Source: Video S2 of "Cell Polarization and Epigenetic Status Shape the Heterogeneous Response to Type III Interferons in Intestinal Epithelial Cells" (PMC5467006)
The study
The authors compare how mouse intestinal epithelial cells respond, cell by cell, to a type I interferon (IFN-β) and a type III interferon (IFN-λ3), using a cell line and gut organoids under different culture conditions.

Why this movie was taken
It follows the response in live cells of a clonal line grown for 21 days on semipermeable transwell inserts, which lets them form a confluent, apical-basolaterally polarized layer. The cells carry TurboRFP under control of the promoter region of Mx2, an interferon-stimulated gene; red signal reports induction of this reporter. Left: red fluorescence; right: bright field, apparently of the same fields. Top row: 500 U/ml IFN-β; bottom row: 20 ng/ml IFN-λ3. The printed clock runs from 00:30 to 20:00 hours, about 15 min per frame if evenly spaced; it presumably counts from interferon addition, but this is not stated. No scale bar is given.

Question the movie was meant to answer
When, in which cells and how strongly does the reporter signal change under each interferon, and how do the two rows compare?

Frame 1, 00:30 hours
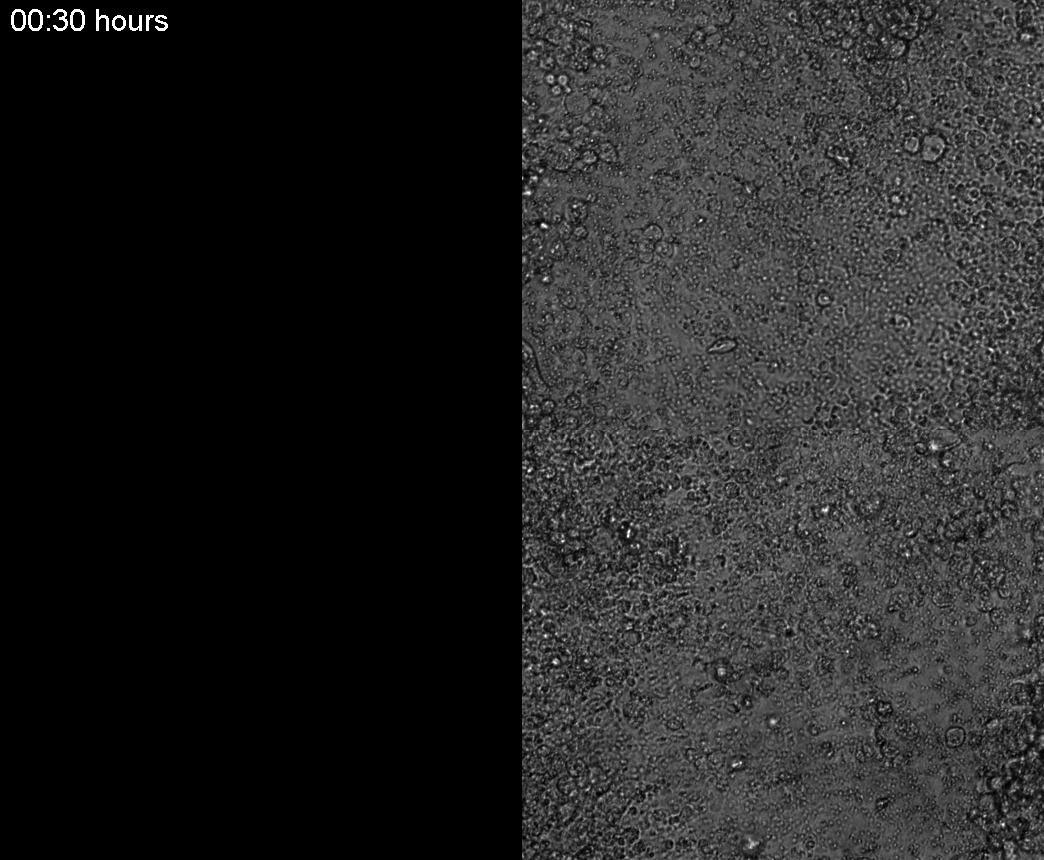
The two epithelial layers sit at baseline: neither the IFN-β nor the IFN-λ3 culture shows detectable TurboRFP at 00:30, so the Mx2 promoter is either silent or not yet read out as protein. Bright field confirms that cells are there to respond. Densely packed, cobblestone-like cells are clearest toward the edges of both fields, with scattered rounded cells, probably loosened or dying ones lying on the layer; some of the fine speckle may come from the pores of the insert.

From other work, IFN-β binds IFNAR1/IFNAR2, whereas IFN-λ binds IFNLR1/IL10RB, a receptor largely confined to epithelia. Both activate JAK1 and TYK2, which drive assembly of STAT1, STAT2 and IRF9 into ISGF3; this complex enters the nucleus and switches on antiviral genes such as Mx2. STAT activation takes minutes, but the reporter must still be transcribed, translated and folded into a mature fluorophore, so darkness now does not mean that signalling is absent.

The experiment asks whether these receptors produce different timing, strength or fractions of responding cells once the epithelium has polarized. Because the line is clonal, cell-to-cell differences would probably reflect cell state, receptor abundance or chance promoter activation more than inherited variation.

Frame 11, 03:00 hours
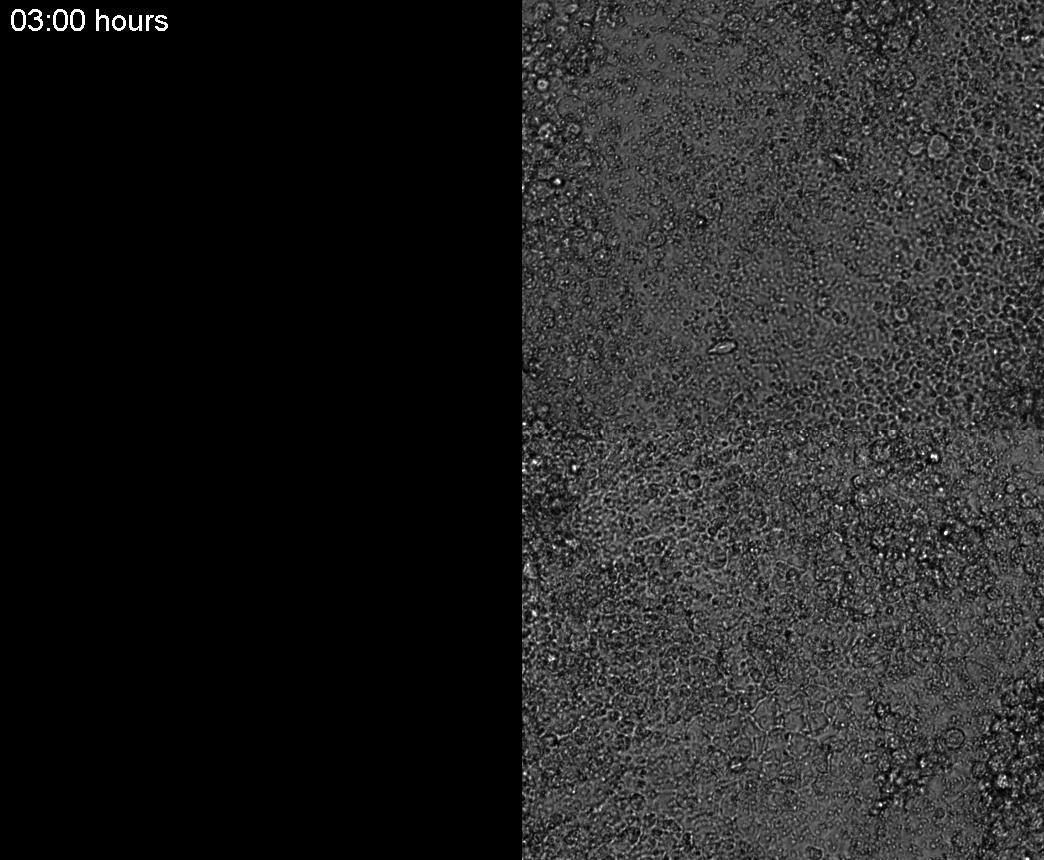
Neither epithelium has yet produced detectable TurboRFP by 03:00, so both interferon responses are still in their silent phase and cannot be ranked. If the clock starts at interferon addition, receptor signalling has probably already moved ISGF3 into the nuclei, since in other cells STAT phosphorylation peaks within about an hour and interferon-stimulated transcripts rise over the next few hours. The delay would then lie downstream, in building up enough reporter mRNA and in the slow maturation of the fluorophore. Weak expression below the display threshold, or slow access of cytokine to receptors in a polarized layer, would look the same.

The layers stay intact, with no spreading loss of cells that would suggest early toxicity. Cobblestone borders become easier to see in parts of both fields, but a small focus shift could explain this, so it is not evidence of junction remodelling. Some rounded cells on the surface shift or disappear between views, consistent with loosely attached, shed cells.

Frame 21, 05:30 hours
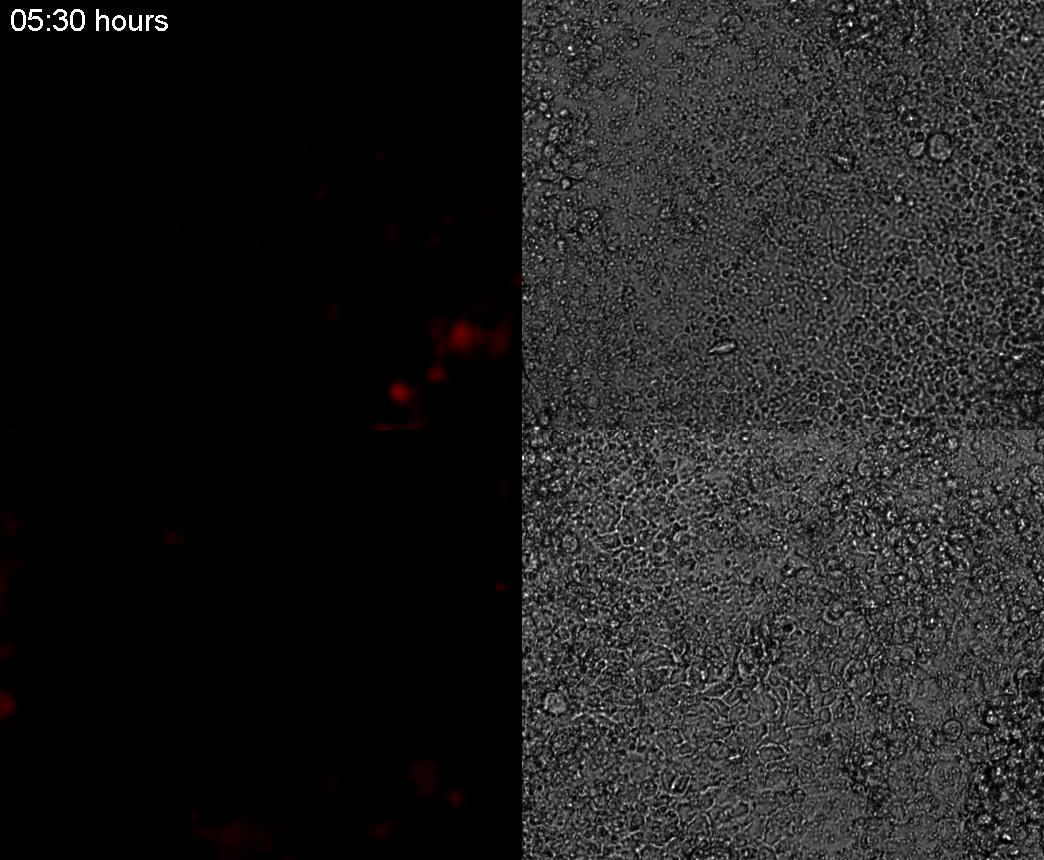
Reporter protein has now built up to detectable levels in a small minority of cells under both interferons, ending the silent phase. A single IFN-λ3 cell is barely above black from 03:30, the first two IFN-β cells follow at about 04:00, and both are plain by 04:15. Onset is therefore nearly simultaneous, as expected if both pathways share a delay downstream of JAK-STAT signalling. With one or two cells setting the time in each field, the half-hour difference does not rank the pathways, and this movie alone cannot say what polarization does to the delay.

The first positive cells brighten while new, dimmer ones join them, as expected when a stable fluorophore accumulates from continuing Mx2-promoter activity. IFN-β has the brightest group, within a cobblestone region, plus faint scattered cells; IFN-λ3 has dimmer foci, most of them along the field edges. With so few responders, this is too early to rank strength or fraction.

Most neighbours remain dark despite presumably receiving the same cytokine, so responsiveness varies between cells. Grouped responders may share a state or local cytokine access, though out-of-focus blur can make one cell look like several. Bright field shows no link between responding and obvious damage.

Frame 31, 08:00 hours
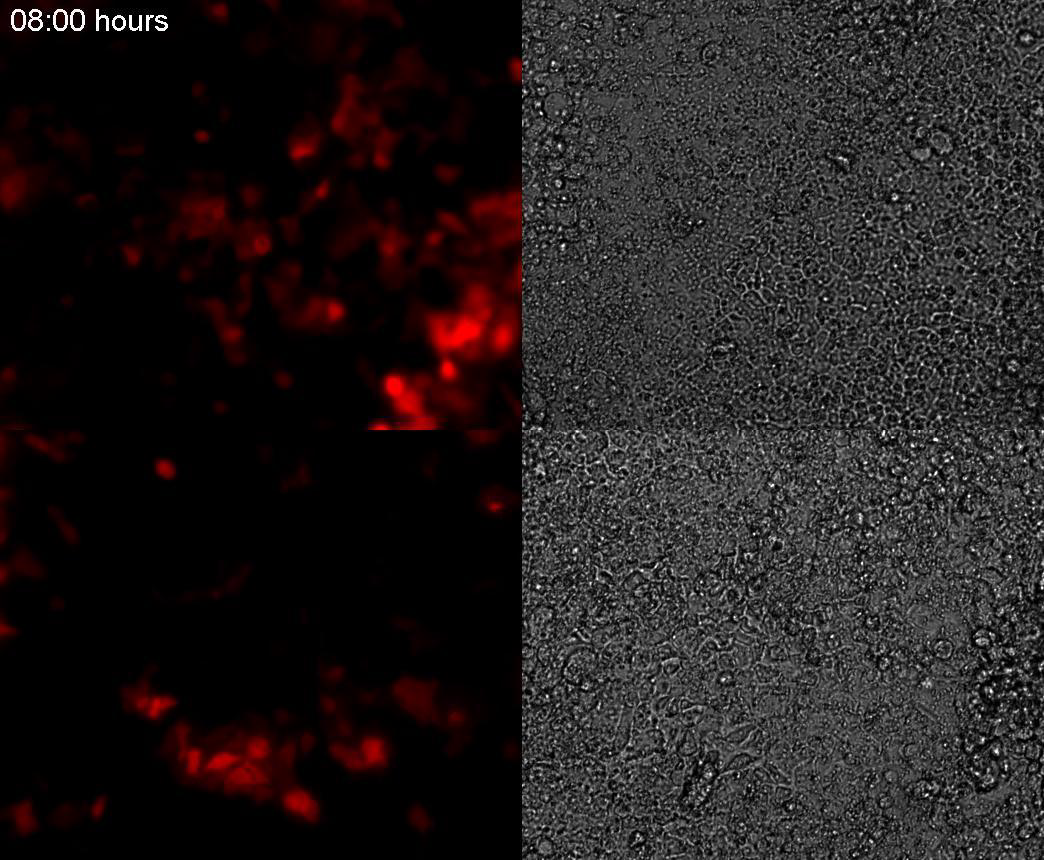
Mx2-promoter output is now building up in both epithelia, and IFN-β has moved ahead in how many cells respond and how brightly: detectable TurboRFP covers about a quarter of its field against a tenth under IFN-λ3. IFN-β cells that were barely positive at 05:30 brighten steadily in place. New responders emerge almost throughout that layer from about 06:00 and spread most visibly after 06:45, while the first group becomes very bright.

The whole IFN-λ3 field has slid by about a fifth of its height since 05:30, carrying fluorescence and bright field together and equally in every part. This is a shift of the imaged layer, not cell migration. The weak foci that lay at the field's edge at 05:30 are now the main cluster inside it, and fresh tissue has come into view beyond them. Tissue visible throughout also brightens, so the IFN-λ3 rise is real, but much of that layer is still dark.

Responders appear at separate sites rather than as an advancing front, which argues against a relay from the first positive cells. More likely, each cell crosses the detection threshold at its own time, set by receptor or STAT levels and promoter bursts. The darkness of many cells at 05:30 was therefore partly lateness, not unresponsiveness. IFN-λ3's weaker output could reflect fewer receptors or weaker signalling, but one field each and doses not shown to be equivalent limit the ranking.

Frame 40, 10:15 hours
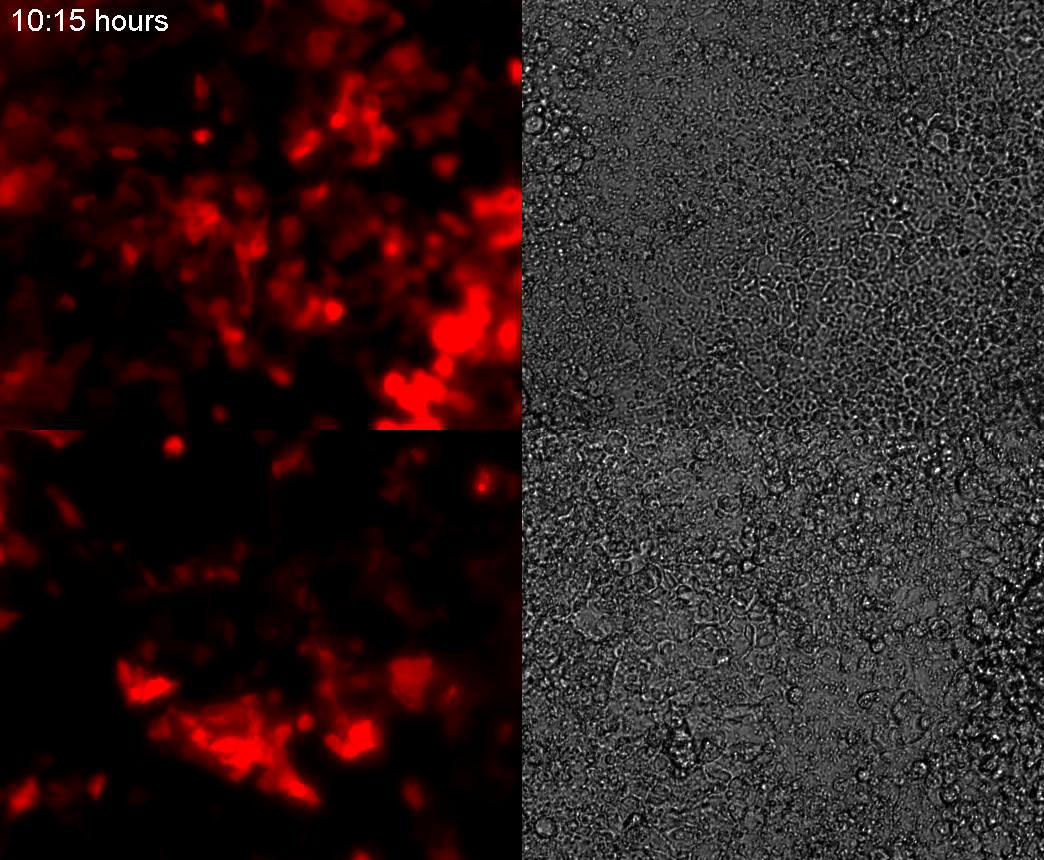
Both epithelia are still accumulating TurboRFP at 10:15 with no sign of a plateau, so reporter synthesis continues to outpace loss in most responders. Because the fluorophore is probably long-lived, this rise could come from continuing ISGF3 activity or from translation of mRNA made earlier.

Under IFN-β, cells that were faint at 08:00 become clearly positive, and new dim cells fill dark areas, including the side opposite the brightest group. That group now saturates the display, hiding further gains. Under IFN-λ3, the main cluster strengthens steadily and separate late responders appear: a faint row of cells in mid-layer brightens, followed by weak patches elsewhere. IFN-λ3 recruitment is therefore continuing too, but much of its layer remains dark.

Early responders largely remain the brightest, so cells probably differ in reporter production rate as well as start time, perhaps through receptor or STAT abundance. The IFN-λ3 clustering could reflect a shared cell state or uneven cytokine access; bright field cannot distinguish them.

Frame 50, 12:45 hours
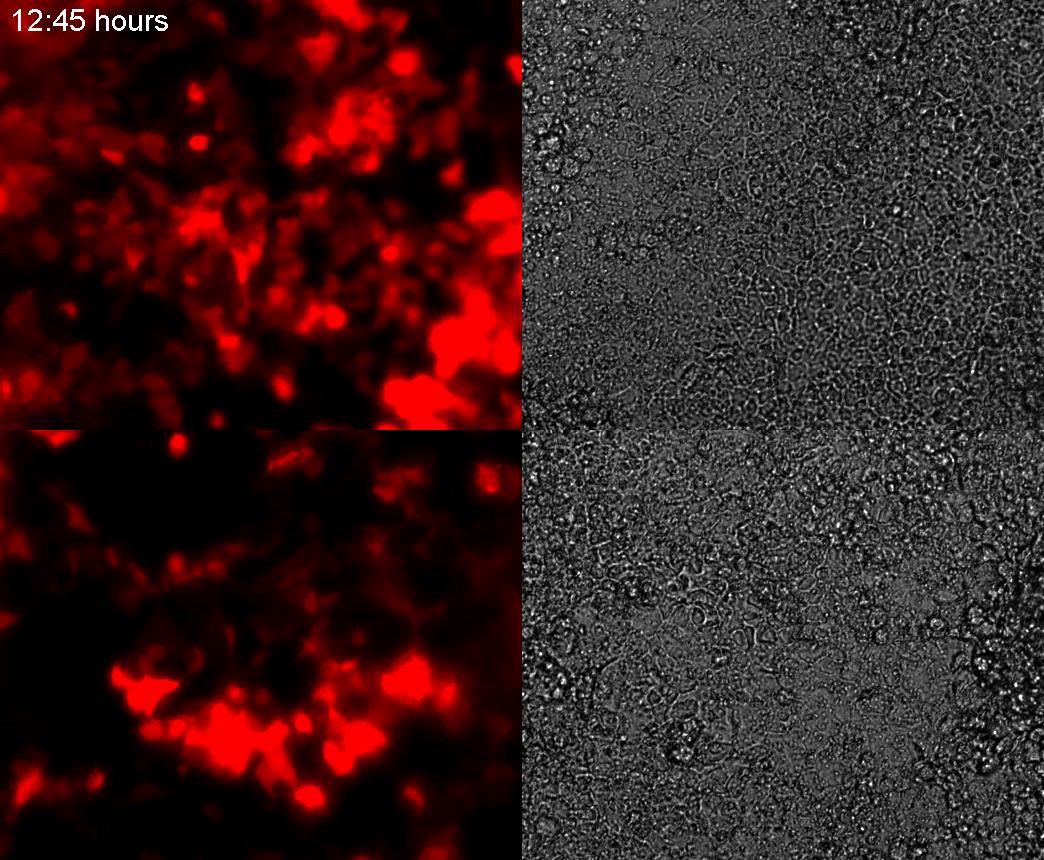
Reporter output is still rising in both epithelia at 12:45, and the strongest IFN-λ3 responders have caught up far enough to reach the display ceiling, as the brightest IFN-β cells did earlier. A patch beside the main IFN-λ3 cluster goes from moderate to saturated, mostly between 10:45 and 12:00. IFN-λ3 can therefore drive strong Mx2-promoter output in individual cells, which refines the earlier "weaker output" reading: the clearer difference now is how many cells respond, though saturation hides differences among the brightest.

Under IFN-β, dim cells strengthen across most of the layer and fill gaps between responders. IFN-λ3 also gains faint cells in mid-layer, but the side beyond its cluster stays nearly dark even though bright field shows cellular texture there. Such a persistent gap probably reflects low receptor or signalling competence, or restricted cytokine access, rather than lateness alone. Continuing faint recruitment suggests ongoing transcription, but slow accumulation from earlier mRNA remains possible.

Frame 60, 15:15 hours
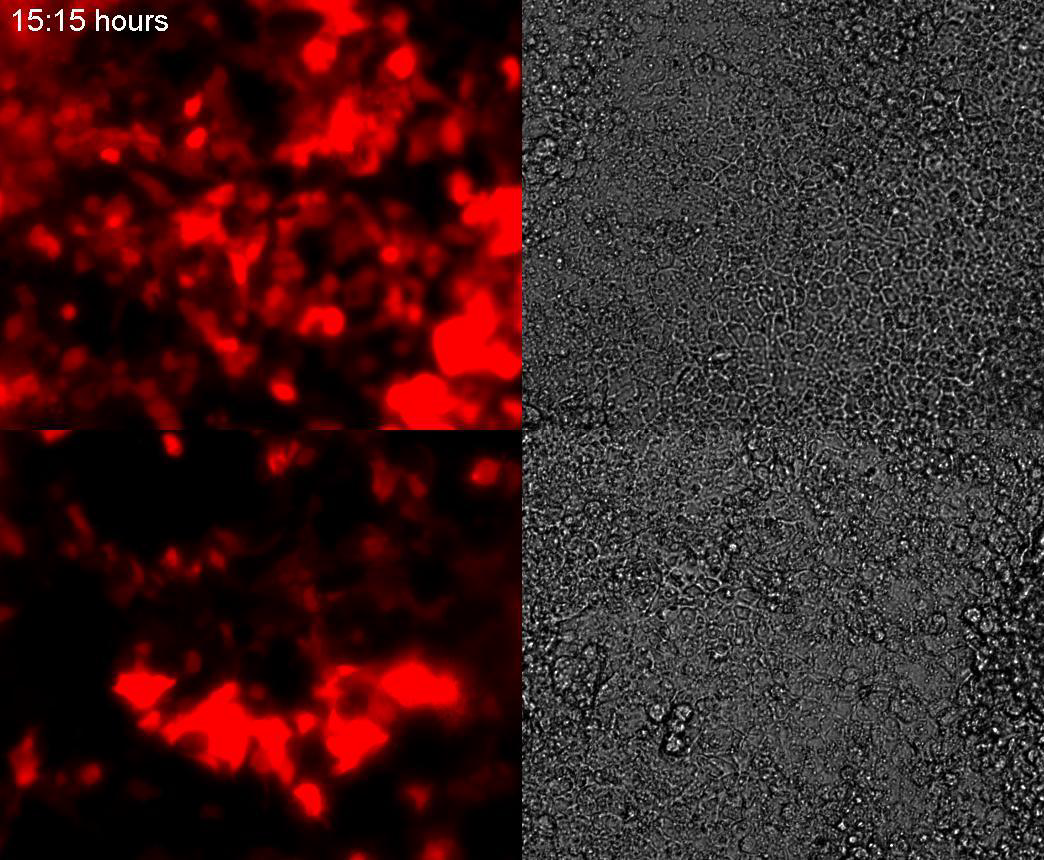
The two epithelia now move in opposite directions: IFN-β is still widening and strengthening its response, whereas the IFN-λ3 layer has passed its peak. Under IFN-β, dim cells strengthen across the layer, especially opposite the brightest group, and detectable TurboRFP grows from about 75% to 83% of the field. A moderately positive cell beside that group reaches saturation between 13:15 and 14:00, stretches until it touches the group, then is a separate round body again by 14:15, so cells here change shape as well as accumulate TurboRFP.

Under IFN-λ3, total signal crests at about 14:15 and then slips by a few percent. Up to the crest the main cluster fills in and one end brightens into a continuous saturated patch; afterwards the cluster roughly holds while the mid-layer row and other weak cells begin to fade. New recruitment has stalled, so loss probably now exceeds synthesis in the weaker responders; small dimming in any one cell could also be focus drift. The persistently dark side supports limited competence or cytokine access over mere lateness.

Rounded cells become more distinct in the IFN-λ3 layer, with a clump building at the dark side of the field since about 12:45. Both layers remain broadly intact, so widespread death does not explain the difference.

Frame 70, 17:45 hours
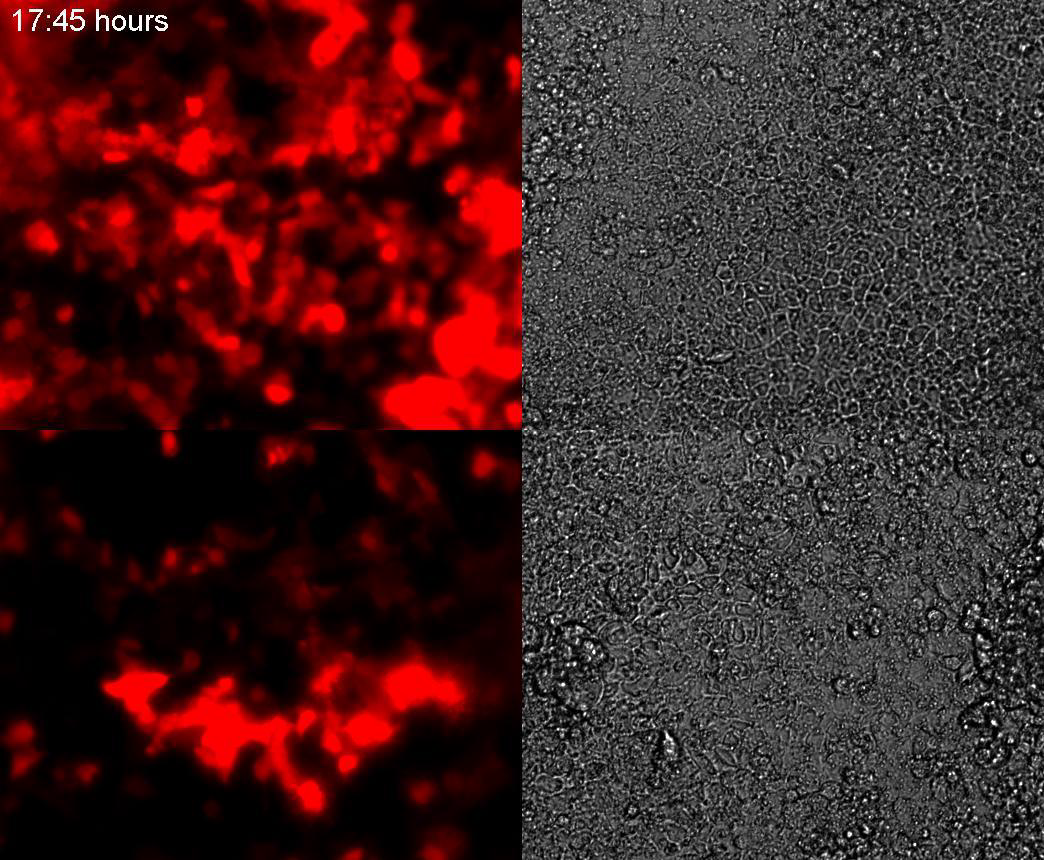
The IFN-β layer is slowing toward a plateau, whereas the IFN-λ3 layer is now clearly losing TurboRFP. Since 15:15, total displayed signal has risen by about 10% under IFN-β, an underestimate because its brightest cells are saturated, and fallen by about 9% under IFN-λ3. Under IFN-β, the widespread pattern persists with dark gaps much as before, but single cells can still switch strongly: a dim cell abutting the lower of two small bright neighbours climbs to saturation between about 16:30 and 17:15, so the two now read as one large patch.

Under IFN-λ3, mid-layer cells dim by about a third, and the main cluster narrows and breaks into smaller bright pieces on one flank. Covered area and saturated area shrink together, which simple blurring would not do. Reduced promoter output with continuing reporter loss fits, and bleaching, cell rearrangement or shedding could contribute. In human cells SOCS1 suppresses both pathways [PMC4508043], while USP18 mainly blunts IFN-α and leaves IFN-β and IFN-λ active [PMC3136508]; this movie does not test feedback.

A few rounded cells on the IFN-λ3 layer draw together into one compact body by about 15:45 to 16:45, probably dying or shedding. The body sits against the flank of the bright cluster, so whether its cells responded cannot be told.

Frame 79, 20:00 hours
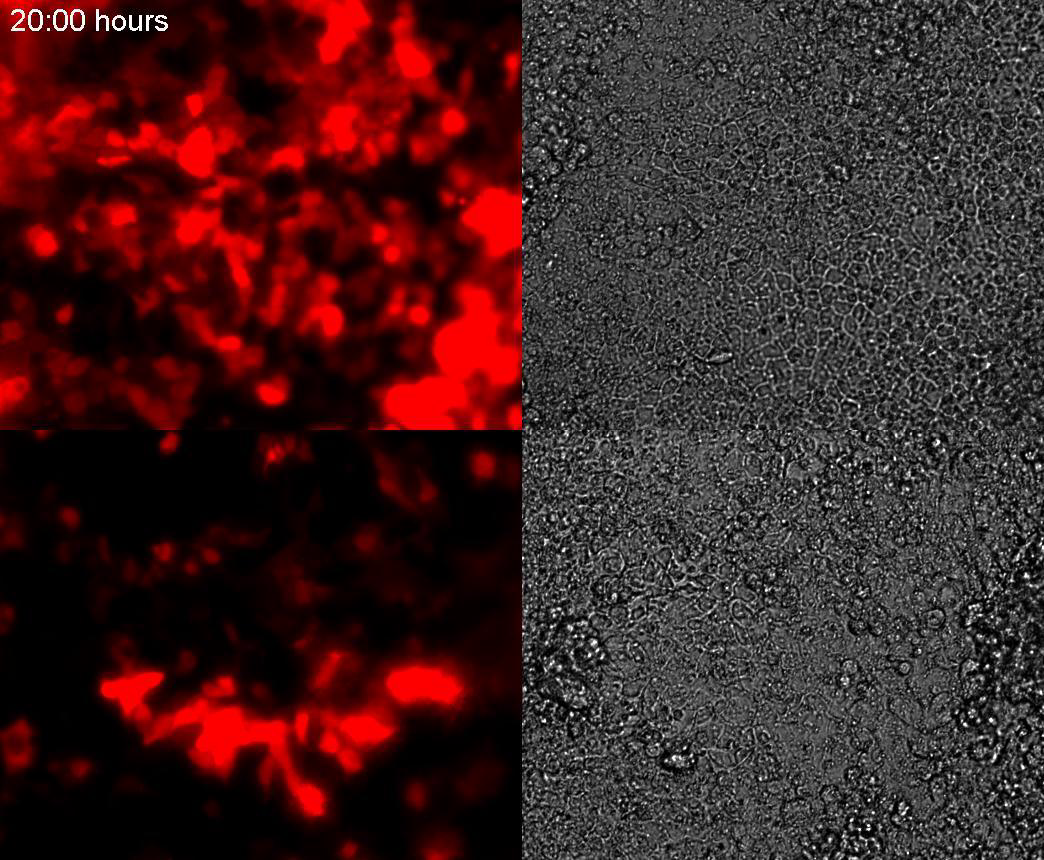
The IFN-β layer ends at a plateau, level from about 19:15, while the IFN-λ3 layer is still fading. Under IFN-β, responders fill most of the layer, with small shifts in cell outline and persistent dark gaps. Under IFN-λ3, total signal falls by a further tenth since 17:45. The main cluster loses its dimmer bridges; its far end stays saturated but becomes a separate, compact patch, neighbouring cells look more elongated, and mid-layer cells continue to dim. Drift is now slight, and sharper focus would not shrink the saturated area, so reporter loss outpacing synthesis is the simplest reading, with cell rearrangement and bleaching as possible contributors.

Overall, the two pathways start almost together, between 03:30 and 04:15, then diverge in recruitment and in duration: IFN-β engages most of the layer and holds, whereas IFN-λ3 drives strong output in a restricted subset, crests at about 14:15 and has lost about a fifth of its displayed signal by now. Differences in receptor abundance, signalling threshold or feedback would fit, but dose and basal or apical cytokine access remain untested here, and each condition shows one field.

Dense clumps of rounded cells have grown at the margins of the IFN-λ3 field, yet most of that layer stays intact, so overt cell loss does not explain its narrower response.

